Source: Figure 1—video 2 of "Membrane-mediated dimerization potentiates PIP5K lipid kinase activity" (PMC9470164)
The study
The authors use purified and cell-lysate proteins on artificial supported lipid bilayers to ask how PIP5K, which makes PI(4,5)P2 from PI(4)P, binds membranes, whether it does so as single or paired molecules, and how this relates to its activity. No cells are filmed.

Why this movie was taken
It is part of the basic comparison of two lipid kinases, PIP5KB and PIP4KB (a companion movie shows PIP4KB). Human PIP5KB fused to the fluorescent protein mNeonGreen (mNG) was expressed in HEK293 cells; the cleared lysate was diluted to picomolar kinase (5 pM in the figure legend, 10 pM in the text) over a bilayer of 96% DOPC and 4% PI(4,5)P2. Single-molecule TIRF imaging detects mNG at the membrane, shown as bright spots on a dark background. Illumination is continuous and chosen to bleach mNG; about 80% of the mNG is fluorescent. Single panel; printed clock 0.0 to 9.9 s. Scale bar 2 µm.

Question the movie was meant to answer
How do individual mNG-PIP5KB particles behave on the membrane, and how does their brightness change during imaging?

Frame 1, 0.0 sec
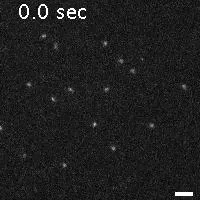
PIP5KB is a peripheral membrane kinase that docks on the inner leaflet of the plasma membrane in cells and phosphorylates PI(4)P to PI(4,5)P2. Other work indicates that it also binds this product, which can hold the enzyme where it has been active. This bilayer offers 4% PI(4,5)P2 in inert DOPC and no PI(4)P, so the movie isolates product binding from catalysis. Kinases in solution diffuse too fast to form spots, so each spot should be an mNG-PIP5KB particle held on lipid.

At the start, about sixteen kinase particles are bound across a field roughly 22 µm wide. They are well separated, as expected at picomolar concentration, so each can be followed individually, and chance overlap should be rare. Most are of similar brightness, with a few dimmer ones, but one noisy frame cannot separate one mNG from two, nor show movement.

The test is how each particle loses its light under continuous illumination. A monomer should bleach in one step; a dimer can bleach in two, although with 80% of mNG fluorescent about a third of visible dimers would carry only one working tag. Loss in a single step could also mean that the kinase left the membrane.

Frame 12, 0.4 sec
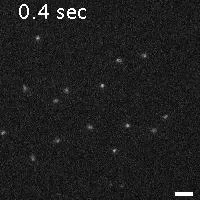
PIP5KB particles diffuse along the bilayer while others are lost or arrive, so binding to PI(4,5)P2 holds the kinase at the membrane without anchoring it in place. Particles that can be followed throughout end about 0.3 to 1 µm from where they began, with no shared direction. This gives a diffusion coefficient near 0.2 µm²/s, slower than typical for a free lipid in a fluid DOPC bilayer and plausible for a protein holding several lipids.

Five of the original particles are gone. Two vanish within about 0.1 s, and two others keep most of their light until their last exposure, as expected for bleaching of a single mNG or for unbinding. The fifth falls to roughly a third of its light for two frames before disappearing. Two mNGs bleaching in turn is unlikely here, because before the drop this particle was no brighter than its neighbours; a partly dark mNG fits better.

At least three particles appear far from any neighbour, probably new landings, though mNG blinking is possible. One initially dim particle brightens within 0.1 s and stays bright, so it probably landed mid-exposure; initial dimness therefore need not mean fewer tags.

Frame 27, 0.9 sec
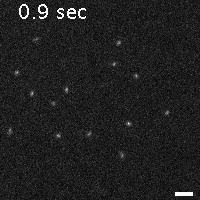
PIP5KB stays bound to PI(4,5)P2 while it wanders: at least eleven of the fifteen clear particles last the whole half second, so many of these binding events outlive it. The survivors end about 0.1 to 1 µm from where they were, in mixed directions, consistent with a diffusion coefficient near 0.2 µm²/s and in line with the earlier estimate.

Three particles disappear at different times, and at least two appear. One newcomer is faint at first and bright 0.1 s later, again suggesting a landing mid-exposure. A fourth particle either jumps about 1.4 µm in 0.1 s or, more likely at this diffusion rate, is lost as another lands nearby. Loss and arrival thus nearly balance, with fourteen particles now.

No particle shows a clear two-step loss. One dims sharply and then recovers, which bleaching cannot do, so dimming in one frame, including the earlier example, is weak evidence for a dimer.

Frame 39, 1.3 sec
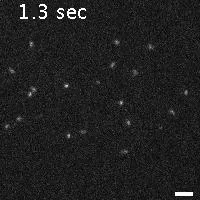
Landings of PIP5KB now outpace losses, taking the field from fourteen clear particles to about eighteen, plus one or two faint ones. Two newcomers are already faint a frame before becoming bright or have neighbours nearby, but most of the six or so arrivals settle well away from others. With so few molecules, this gain could be chance in a binding-unbinding balance and needs no cooperative recruitment.

Twelve of the fourteen earlier particles persist, moving about 0.1 to 0.7 µm, so diffusion stays near 0.15 to 0.2 µm²/s. One other disappears without an intermediate brightness. The last is missing at 1.0 s, and a particle returns within about 0.7 µm by 1.1 s; mNG may have blinked, or another kinase landed nearby.

At 1.2 s one particle becomes a close pair, about 0.7 µm apart by 1.3 s. A new landing is likelier than a dimer splitting, since the single particle was not clearly twice as bright. Another newcomer barely moves for 0.2 s, then dims, which is not yet evidence of two-step bleaching because others dim and recover.

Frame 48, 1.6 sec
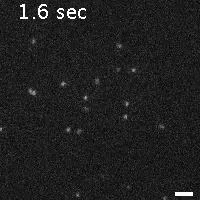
PIP5KB losses catch up with landings, so the earlier gain was probably a chance swing in the binding-unbinding balance. About seven particles drop out, four of them between 1.4 and 1.5 s and far apart, while about five or six appear, several still faint. One of these faint arrivals lies only about 0.7 µm from a kinase that went dark at 1.5 s, so it may be the same kinase after an mNG blink. Roughly fifteen clear particles and a few faint ones remain. Most losses show no half-bright stage, as expected for one working mNG bleaching or for the whole kinase leaving the membrane; two bleaching steps within 0.1 s would look the same.

About twelve particles persist and end 0.15 to 0.8 µm away, keeping diffusion near 0.2 µm²/s. Two of them dim at 1.4 s and recover by 1.6 s. In one, the total light, not just the peak, halves for two frames and then returns in full, so blur cannot be the whole cause: an mNG that blinks can mimic a bleaching step.

The close pair merges into one bright spot, then resolves again about 0.4 µm apart. The two kinases therefore show no lasting association, and ordinary diffusion can explain both their meeting and their continued closeness.

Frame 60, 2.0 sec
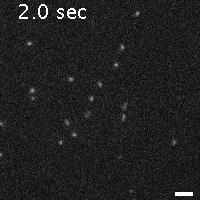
PIP5KB binding is steadier over these 0.4 s: about thirteen of the fifteen or so clear particles persist, and landings roughly replace losses, leaving sixteen to eighteen clear particles. The survivors end about 0.2 to 1 µm away in mixed directions, again giving about 0.2 µm²/s, so the kinase keeps its hold on lipid while moving.

Several particles become dim but also broad or elongated, as movement within an exposure would produce; one that was faint at 1.6 s is bright at 1.7 s. One particle spreads at 1.9 s with most of its total light intact and is gone at 2.0 s, so this is not a two-step bleach. Another, undetectable at 1.6 s, is visible from 1.7 to 1.9 s only about 0.5 µm from where a kinase sat at 1.5 s, and is almost gone by 2.0 s. This is probably one kinase whose mNG blinked, although a brief new binding event nearby is possible. A seeming 2 µm leap between 1.7 and 1.8 s is more likely one kinase lost and another landing nearby.

The close pair blurs together, then separates to about 0.9 µm, as expected for two independently diffusing kinases.

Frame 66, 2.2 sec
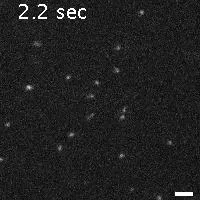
PIP5KB stays bound to PI(4,5)P2 almost throughout this 0.2 s: only one of the sixteen to eighteen clear particles disappears outright. It goes within about 0.1 s without a half-bright stage, so bleaching and unbinding remain equally possible. The faint newcomer seen at 2.0 s is bright by 2.1 s and stays so, again suggesting a landing mid-exposure. Another particle comes in from the field's edge, probably by diffusing along the bilayer.

The survivors end about 0.2 to 0.9 µm away, giving roughly 0.2 to 0.3 µm²/s, in line with earlier estimates. One kinase goes from dim and diffuse to compact and brighter, then to a dim streak, which favours movement during the exposure over loss of a tag.

The close pair comes back together, first as a two-lobed spot and then as the brightest one here. Both mNGs probably still shine but lie too close to resolve; the overlap does not show that the kinases have dimerized.

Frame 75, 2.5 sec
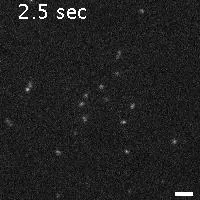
PIP5KB mostly holds its grip on PI(4,5)P2 over this 0.3 s while continuing to diffuse. Two well-isolated kinases vanish between 2.2 and 2.3 s, and two near the field's edge also disappear, perhaps by diffusing out of view. About fifteen clear particles remain, plus several faint ones. The survivors move about 0.15 to 1 µm, giving roughly 0.3 µm²/s, within the earlier range.

The close pair resolves again into two spots 0.6 to 0.8 µm apart, confirming that its bright merger was overlap without loss of either mNG. A different neighbouring pair drifts from about 0.9 to 2 µm apart, so proximity alone does not tether kinases.

A new particle appears about 1 µm from another at 2.5 s, probably by landing. Three particles dim or smear and then recover, as blur would produce. One compact kinase instead fades almost in place at 2.5 s; partial bleaching, blinking or loss mid-exposure could each explain this, and later frames must decide.

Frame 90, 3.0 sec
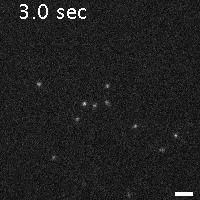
PIP5KB particles now disappear faster than new ones appear, cutting about fifteen clear particles to ten, plus a faint one at the field's edge. Only two or three arrivals last to 3.0 s; another shows only at 2.6 s. With so few molecules, this may still be a chance dip in the balance.

Two kinases bright in one frame vanish by the next, at 2.7 and 2.9 s, fitting one-step bleaching or unbinding. Others dim first, including one that almost fades out at 2.8 s before disappearing, but loss during an exposure would look the same, so bleaching of two tags remains unproven. Faint particles also recover: one near the centre is bright again by 2.6 s.

The close pair separates to about 1 µm, then one partner dims and vanishes while the other persists at ordinary brightness, supporting two independent kinases. Eight survivors move about 0.3 to 1.4 µm, keeping diffusion near 0.3 µm²/s.

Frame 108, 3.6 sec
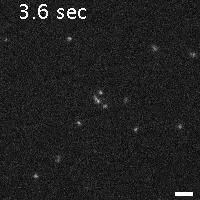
PIP5KB arrivals outpace losses again, so the earlier drop was probably a chance dip. Eight of the ten clear particles last the full 0.6 s, and the field ends with about eleven clear particles and two faint ones. Newcomers appear far apart, with no sign of landing beside kinases already bound. Two are faint before brightening, fitting mid-exposure landing, and one near the edge may have diffused in. Fresh kinase from solution probably brings unbleached mNG, so a steady count could hide bleached kinases still on the lipid.

Of the two losses, one particle dims and spreads at 3.3 s before vanishing, and the other disappears between 3.4 and 3.5 s. Neither shows a sustained half-bright stage.

Two central kinases drift from about 1.2 µm apart into one bright spot at 3.5 s, then become elongated again, so overlap explains the brightness without dimerization. Survivors move about 0.3 to 1.4 µm, still near 0.3 µm²/s.

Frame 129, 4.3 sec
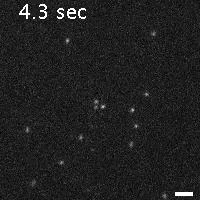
PIP5KB landings again keep pace with losses, leaving about thirteen visible particles. Two newcomers, faint at 4.0 s, remain bound through 4.3 s, and a third appears far from its neighbours; another shows only at 4.2 s, a very short stay or early loss of its mNG. One kinase near the field's edge may simply have diffused out, while two others go dark between 4.1 and 4.3 s.

The elongated central spot resolves into two, giving a loose cluster of four kinases. One of them fades at 3.9 s and is gone by 4.0 s; the other three keep rearranging, so they are neighbours without a stable assembly.

One kinase looks dim from after 3.6 s to 4.3 s, yet its total light stays at four fifths or more of a typical kinase's, too much for the loss of one of two mNGs. Another that looks faint until 3.8 s already has full total light by 3.7 s. Spread from movement during the exposure thus explains much of the dimness. Survivors move about 0.2 to 1.6 µm, still near 0.3 µm²/s; an apparent 1.6 µm leap after 4.1 s is more likely one loss plus one landing.

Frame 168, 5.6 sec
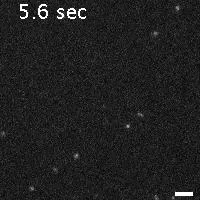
PIP5KB particles are lost faster than they are replaced, taking the field from about fourteen to ten. Only about half of the starting particles remain after 1.3 s, implying an apparent visible lifetime of roughly 1.5 to 2 s. That combines unbinding with mNG bleaching, so true dwell on PI(4,5)P2 could be longer. Several newcomers appear, one faint at 5.3 s and bright by 5.6 s. Survivors end about 0.1 to 1 µm away, below the earlier diffusion estimates, but on few particles.

The central cluster loses its dimmest kinase by 4.5 s. Of the other two, one is gone by 5.4 s, and the last is bright through 5.5 s and only a faint trace at 5.6 s, perhaps leaving or blinking. A second pair drifts to about 0.7 µm apart; one of the two is gone by 5.1 s, and its partner stays on at ordinary brightness.

One kinase is bright at 4.5 s, weak and flickering from 4.7 to 5.4 s, and back to about two thirds of ordinary light at 5.5 and 5.6 s in nearly the same place. Before dimming it was no brighter than other kinases, and the weak stage carries well under half their light, then recovers. An mNG flickering between dark and bright fits this; two mNGs bleaching in turn do not.

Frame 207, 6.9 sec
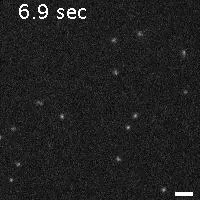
PIP5KB landings now outpace losses, raising the count from ten particles to about fifteen. Newcomers bind across the field and reach much the same brightness as earlier kinases, so the bilayer still captures unbleached kinase from solution. About four original particles remain after 1.3 s, consistent with the apparent lifetime of roughly 1.5 s. One arrival shows only from 5.7 to 5.9 s, so some bindings may be much shorter, though early bleaching would look alike. The last kinase of the earlier central cluster, nearly dark at 5.6 s, is bright again at 5.7 s about 0.3 µm away, as a blinking mNG would be, and is lost by 6.1 s.

Two central kinases stay bright throughout, ending only about 0.1 and 0.5 µm away, while another travels about 1.7 µm. Such scatter is expected for random diffusion. One of the two has been visible since 0.3 s at a steady single level, so a few PIP5KB molecules keep both lipid and a working mNG far longer than most. Two newer kinases near the field's edge merge into one elongated spot at 6.6 s, then separate to 1.9 µm, showing no lasting association.

One long-lived particle is fully bright at 6.6 s and absent at 6.7 s, fitting one-step bleaching or unbinding. Another smears at 6.7 s and fades to a faint trace at 6.8 and 6.9 s; loss or blinking could explain it.

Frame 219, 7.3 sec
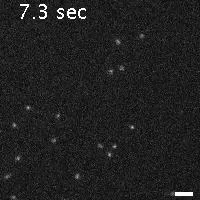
PIP5KB landings slightly outpace losses, so the field ends with about sixteen particles, counting one faint kinase near the edge. Three clear newcomers are faint before brightening, fitting mid-exposure landing. Another kinase appears only at 7.0 to 7.1 s, faint then brighter, before vanishing: either a brief stay on PI(4,5)P2 or early bleaching. The kinase that was nearly dark at 6.8 and 6.9 s is fully bright again by 7.0 s, so its mNG had probably blinked while it stayed bound.

Two isolated kinases are gone by 7.0 s, one straight from ordinary brightness and the other from about two thirds of it at 6.9 s, again leaving bleaching and unbinding unresolved. The two long-lived central kinases drift together, from 1.5 µm to an elongated spot at 7.2 s, then leave one spot at 7.3 s with the total light of a single kinase. One partner therefore left, bleached or went dark; overlap of two bright mNGs would be twice as bright, and there is no sign of a lasting dimer.

Elsewhere one particle becomes two, 1.3 µm apart, within about 0.1 s. Splitting would require unusually fast diffusion, so a new landing is likelier. Survivors move about 0.3 to 1.4 µm, keeping diffusion near 0.3 µm²/s.

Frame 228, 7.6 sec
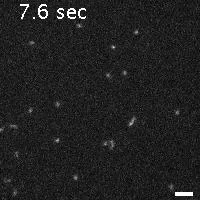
PIP5KB landings clearly outpace losses, raising the count from about seventeen particles to about twenty-one, among the highest so far, though still within what chance could produce. Almost every earlier kinase keeps its hold on PI(4,5)P2, moving about 0.1 to 0.8 µm, or roughly 0.2 µm²/s. Three newcomers bind far from others, two of them faint before becoming clear; another probably diffuses in across the field's edge.

Two kinases disappear by 7.4 s, yet faint particles about 0.9 and 1.1 µm away appear by 7.5 s and brighten by 7.6 s. These could be mNG blinking or fresh landings, so disappearance does not by itself establish bleaching or unbinding.

The central kinase of ordinary brightness becomes brighter at 7.4 s and carries twice the light of one kinase by 7.5 s, then turns two-lobed, with lobes about 0.7 µm apart by 7.6 s. A dimer splitting would have been doubly bright beforehand, so a second mNG has joined: either a new landing or the partner last seen merging here at 7.2 s, its mNG back from a dark state. Within a trio, two kinases drift until their signals overlap, which alone does not show binding.

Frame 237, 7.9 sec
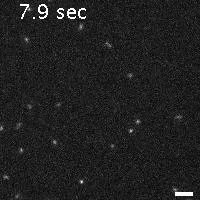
PIP5KB losses now slightly outpace landings, leaving about eighteen clear particles plus one or two faint arrivals near the edge. Most kinases keep their hold on PI(4,5)P2 and move about 0.1 to 0.8 µm, again near 0.2 µm²/s.

The two-lobed spot resolves into two compact kinases of similar brightness that reach about 1.3 µm apart, strengthening the case for two independent particles. The trio instead reduces to two by 7.7 s and to one modest spot by 7.9 s, with no collective departure. Had these neighbours been unresolved, their separate losses could have passed for stepwise bleaching of one oligomer.

One isolated kinase disappears between 7.7 and 7.8 s without a half-bright stage. Another leaves at most a faint trace at 7.9 s, fitting loss during the exposure. A third is missing at 7.7 and 7.8 s, then a particle appears about 0.7 µm away, so mNG blinking or a new landing is possible. One kinase dims and spreads at 7.8 s, then becomes compact and bright, which favours motion blur over bleaching.

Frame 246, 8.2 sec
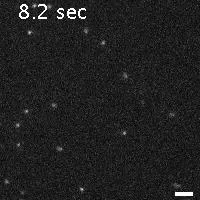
PIP5KB losses outpace landings slightly, but most kinases keep their hold on PI(4,5)P2: about fifteen of the eighteen clear particles persist, and two near the edge come further into view. Survivors move about 0.15 to 0.9 µm in mixed directions, giving roughly 0.3 to 0.4 µm²/s, at the upper end of earlier estimates.

The pair that had resolved to about 1.3 µm apart loses one kinase by 8.0 s, while its neighbour stays bound at ordinary brightness through 8.2 s. Their separate fates again favour two independent particles. A dimmer, isolated kinase also disappears by 8.0 s. Both losses fit one-step bleaching or unbinding. A third kinase is compact at the field's edge at 8.1 s and gone by 8.2 s, so it may have diffused out.

The only new candidate is very faint at 8.2 s, perhaps a kinase landing mid-exposure. Several survivors alternate between smeared and compact without lasting dimming, as motion blur would produce; none shows a clear two-step loss.

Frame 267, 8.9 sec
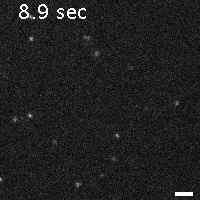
PIP5KB losses outpace landings, taking the field from about sixteen clear particles to roughly ten plus several faint ones, again within chance for so few molecules. Eight or nine original kinases keep their hold on PI(4,5)P2 for 0.7 s, ending about 0.7 to 1.4 µm away, near 0.3 µm²/s.

One isolated kinase lands between 8.4 and 8.5 s, bright at once, then broadens without leaving. Four others turn faint before vanishing, by 8.4, 8.6, 8.8 and 8.9 s. Each starts from the brightness of a single kinase and is faint for only one frame or so, which fits loss partway through an exposure better than two mNGs bleaching in turn. A further kinase dims to about half at 8.5 s and recovers by 8.6 s.

A seeming 2.2 µm leap after 8.7 s is really two kinases: at 8.8 s both are visible, the newcomer still faint and 2.6 µm from the older one, and at 8.9 s only the newcomer is detectable. The older kinase may have left, bleached or entered a dark mNG state. The faint landing candidate at 8.2 s did not persist in place; a dim particle over 2 µm away lasts only from 8.4 to 8.6 s.

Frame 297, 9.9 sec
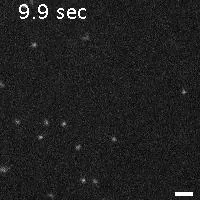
PIP5KB keeps exchanging on and off PI(4,5)P2 to the end, with landings now outpacing losses: the field goes from about ten clear kinases plus faint ones to about fourteen, some at the edge. Two new particles appear by 9.8 s, each about 1.7 to 2 µm from a kinase already bound, too far to need recruitment by it. That kinase, undetectable at 8.9 s, is bright again from 9.0 s within about 0.4 µm of its earlier position, so its mNG had probably blinked while it stayed on the lipid.

About six kinases persist for the full second, ending only 0.1 to 1 µm away. That gives nearer 0.1 µm²/s, below earlier estimates but on few particles. An apparent leap of about 2 µm between 9.1 and 9.2 s is probably one loss plus one landing.

Two kinases approach to about 1.4 µm, separate again to 2.2 µm, then one drops from ordinary brightness at 9.8 s to almost nothing at 9.9 s. Another pair, about 1 µm apart at 9.2 s, blurs together and leaves one ordinary spot by 9.5 s.

The movie shows mobile, transient binding but no convincing two-step loss. Resolved particles share one brightness level from beginning to end, and only overlapping neighbours reach double, which favours one working mNG, and so mostly monomers.

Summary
PIP5KB binds PI(4,5)P2, the lipid it makes, and here that product alone (4% in DOPC, no PI(4)P) holds it at the bilayer. Binding is mobile and transient. About sixteen well-separated mNG-PIP5KB particles are visible at 0.0 s and on average throughout. They diffuse without shared direction at about 0.25 µm²/s, slower than typical for a free lipid. Particles that land during the movie stay visible for a median of about 1.0 s (mean near 1.4 s), and about one in seven for 3 s; this mixes unbinding with bleaching. One central particle is visible from 0.3 s to at least 7.2 s, when it meets another and identity becomes unsure. New particles keep replacing those lost. Counts fall to about ten at 3.0 and 5.6 s, rise to about twenty-one at 7.6 s and end near fourteen at 9.9 s, with no sustained trend. Bright newcomers throughout suggest that fresh, unbleached kinase arrives from solution. Neighbours come together and part again, as near the centre around 3.6 s, without lasting assembly.

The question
PIP5KB particles land, diffuse and disappear individually. Their total brightness forms one narrow level that does not change from landing to loss or from start to end of the movie; only a few percent of measurements exceed it by half, as where close neighbours overlap (2.1 to 2.2, 7.5 s). Most then vanish within about 0.1 s (2.2 to 2.3, 6.6 to 6.7, 7.7 to 7.8 s). If all were stable dimers with 80% working mNG, two thirds of visible particles should start doubly bright. The companion PIP4KB movie does show this: most particles start about twice as bright and drop to one level in steps. PIP5KB is therefore mostly monomeric here. The best two-step candidate, dim from 4.7 to 5.4 s, started at the ordinary single level and partly recovered, so it was probably flickering. Several kinases go dark and return nearby (1.5 to 1.7, 5.5 to 5.7, 8.8 to 9.0 s), as blinking mNG would. If illumination matched, the PIP4KB decay implies that one mNG lasts about 3 to 5 s, so unbinding probably causes most PIP5KB losses; this movie alone cannot separate the two.

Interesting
1. *Strong capture.* About fifteen particles on roughly 490 µm² equals the kinase in some 5 to 10 µm of solution at 10 to 5 pM. Roughly ten new particles appear per second, whereas a binding rate published for dye-labelled PIP5KB (184 per µM per µm² per s, PMC11405805) predicts about one or fewer. Rapid rebinding, blinking, edge crossings or a higher true concentration could contribute. Confidence in a cause is low. Test: landing rates across kinase concentrations and PI(4,5)P2 densities, corrected for bleaching.

2. *Uneven mobility.* Between 5.6 and 6.9 s one central kinase ends about 0.1 µm away while another travels about 1.7 µm. Across longer tracks the spread of mobility is only slightly wider than one diffusion coefficient predicts, and crossing tracks could add that much. The kinase might engage different numbers of lipids; confidence is low. Test: step sizes from thousands of tracks, with lipid-binding mutants.

3. *Meetings without lasting pairing.* A pair merges and separates repeatedly between 1.2 and 2.8 s. Density here is about 0.03 per µm², far below the roughly 100 per µm² above which PIP5KB is reported to dimerize (PMC11405805), so separation is expected. Confidence is moderate for no lasting association, low for no brief contact. Test: two-colour tracking or FRET at increasing kinase density.

